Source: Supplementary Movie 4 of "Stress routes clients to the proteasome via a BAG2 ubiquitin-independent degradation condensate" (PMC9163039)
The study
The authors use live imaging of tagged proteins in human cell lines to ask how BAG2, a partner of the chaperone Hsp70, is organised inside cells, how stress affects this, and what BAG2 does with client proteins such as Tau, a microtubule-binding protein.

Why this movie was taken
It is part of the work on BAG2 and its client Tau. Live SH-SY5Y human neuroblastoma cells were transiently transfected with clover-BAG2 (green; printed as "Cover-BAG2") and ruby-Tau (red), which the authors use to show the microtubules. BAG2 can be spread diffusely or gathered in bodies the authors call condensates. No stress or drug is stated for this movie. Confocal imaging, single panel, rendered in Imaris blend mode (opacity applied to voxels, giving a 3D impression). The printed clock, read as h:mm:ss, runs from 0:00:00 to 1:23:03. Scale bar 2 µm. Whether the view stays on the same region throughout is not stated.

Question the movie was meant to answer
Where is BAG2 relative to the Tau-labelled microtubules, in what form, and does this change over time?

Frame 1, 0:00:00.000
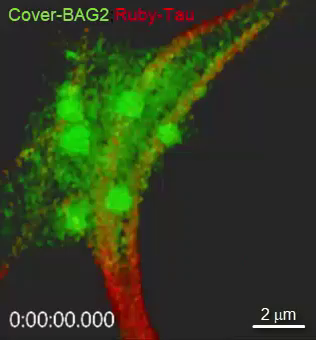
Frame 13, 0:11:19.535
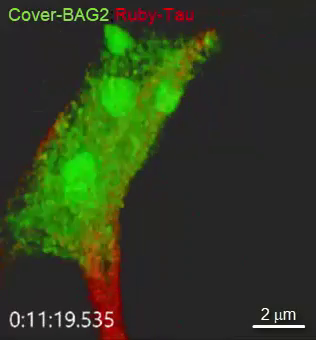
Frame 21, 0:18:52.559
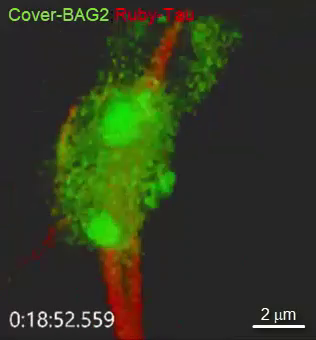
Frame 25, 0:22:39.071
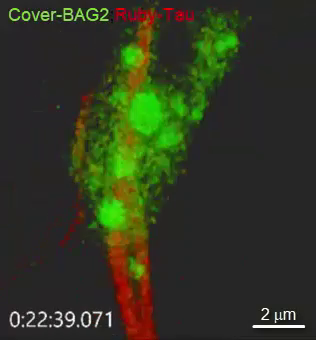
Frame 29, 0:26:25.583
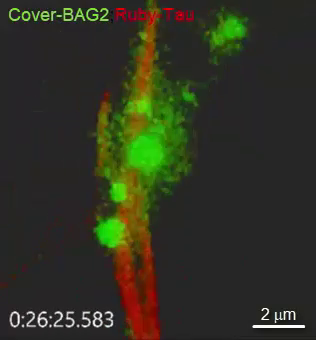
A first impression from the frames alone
The collapsing region is probably a neurite swelling, branch point or growth-cone-like domain, not a cell body. Seen: the BAG2-rich domain is only about 8 µm long at the start. Tau bundles run straight through it, and no nuclear void is visible. It shrinks over about 35 min to beads on a bare Tau bundle, while a second BAG2-rich mass enters at the base from about 47 min. Established: an SH-SY5Y nucleus alone is typically around 10 µm, so this domain is too small for a soma. Inference: the movie probably records collapse or retraction of a neurite compartment. That would explain the loss of the fine pool by drainage, and why bodies are left on a microtubule core. It differs from the earlier reading of a whole cell contracting, and raises the question of whether overexpressed BAG2 and Tau, or light, trigger the collapse.

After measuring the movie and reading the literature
A collapsing cell process, not a cell body
In this one movie the green region that shrinks is too narrow to hold a nucleus and dwindles to a thin Tau-labelled strand with a few BAG2 beads, so it is very probably a collapsing outgrowth and not a whole cell contracting; which kind of outgrowth, and what made it collapse, cannot be told.

What is missing comes first. The decisive test, a wide field with a nuclear stain, does not exist here. There is one process in one movie, with no replicate or control of the same condition, so cause cannot be judged.

On identity the first reader is very probably right. The field is only 12 by 13 µm. The BAG2-rich domain covers 42 µm2 at first and is 4-5 µm across at its widest. Nuclei in 3 of 3 whole-cell movies are 8-11 µm across their short axis. No dark void is seen, but the detector missed one of six known nuclei and an opaque rendering can hide a hollow, so that is weak evidence. The ending is stronger: the region dwindles to a strand about 0.6 µm wide, which a compartment holding a nucleus could not do (inference).

Tau bundles enter through a neck, splay inside and leave as narrow strands at the top. By frame 7 the left, right and lower edges lie inside the picture. A growth-cone-like ending, branch point, swelling or trailing tail would all fit.

The collapse is real at four thresholds: slow to 33 µm2 at 20 min, then fast to about 10 µm2 by 39 min. Peak signals stay level. The neck thins about threefold at one position; nearer the base about twofold, and it reads wide again when the base mass arrives. That mass enters from 45-47 min and advances; whether it is the soma is unknown.

Drainage of fine BAG2 is untested, because the field is cropped and dim voxels are clipped to a constant background. Small bodies 1-2.4 µm clear of the strand speak against a truly bare core: thin cytoplasm may persist unseen, or fragments were shed. Light as trigger is possible, since focused blue light retracts N2a neurites (PMC6890775), but the dose was not found. Published work gives no support to Tau as the cause (PMC7522022).

No other movie (0 of 4) shows this collapse. One, under arsenite and without Tau, shows a process thinning with beads kept along it.

The paper cites the movie only for BAG2 on microtubules. Fig. 6b resembles the late state and omits the broad domain before it.

Growth-cone collapse is well described (PMC3705140). What is left is a caution: in this movie, the strand-with-bodies view is reached while a process collapses.

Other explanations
(1) Whole cell contracting: about 0.03; against it, size and no nucleus left. (2) Margin of a soma whose nucleus lies outside the field or rendered volume: about 0.07; against, edges visible on three sides from f7 and ending as a strand; for, the top is cut by the field. (3) Trailing tail of a migrating cell with the soma at the bottom: a sub-type of the favoured reading, about 0.3; for, a mass rises into view; against or open, it is cut off and shows no nucleus. (4) Focus drift, bleaching or cropping as the whole explanation: about 0.05; peak signals are level. A partial display effect is real: background is one constant value (38, SD 0), so dim voxels are clipped. Small bodies lie clear of the strand: 1.7 µm off at f41 and f49, up to 2.4 µm at f66, 2.1 µm at f71, 1.9 µm at f81 and 1.0 µm at f89. They imply unseen thin cytoplasm or shed fragments, so the strand is bare only at this display setting. (5) Light damage or overexpression as cause: possible, untested. Movie 3's thinner process carries no transfected Tau but had arsenite, so it does not decide.

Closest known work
Nearest: PMC3705140 (opened, passages). NG108-15 growth cones with labelled actin and microtubules: lamellipodium degrades, then pull retraction leaves a bulb or retraction fibres with microtubules confined in the remnant. Same: a broad domain lost on to a core in a neuroblastoma hybrid line. Different: identity known, no BAG2 or Tau. Left as new: only that BAG2 bodies sit on the remnant, in one process. PMC6890775 (opened, passages): focused 473 nm light retracts N2a neurites, some leaving residues; faster and with a focused spot. PMC7522022 (opened, passages): wild-type GFP-tau makes NB2a/d1 neurites resist colchicine retraction, which gives no support to Tau as cause. PMC9163039 (source, opened): BAG2 bodies on microtubules, no collapse described. PMC13142436 (abstract opening only): later BAG2 condensate work on another subject.

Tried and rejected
My first figure of a fourfold thinner strand came from rows inside the splayed domain; re-measured at the neck it is about threefold. Body-to-strand distances from a check at frames 56-76 were wrong, because a body split the strand mask; re-measured in a check. Void test as proof of no nucleus: weak only (1 of 6 controls failed). Bleaching or defocus: rejected. Tau tip position: masked by the label. Drainage by fluorescence balance: not testable in a cropped, clipped field.

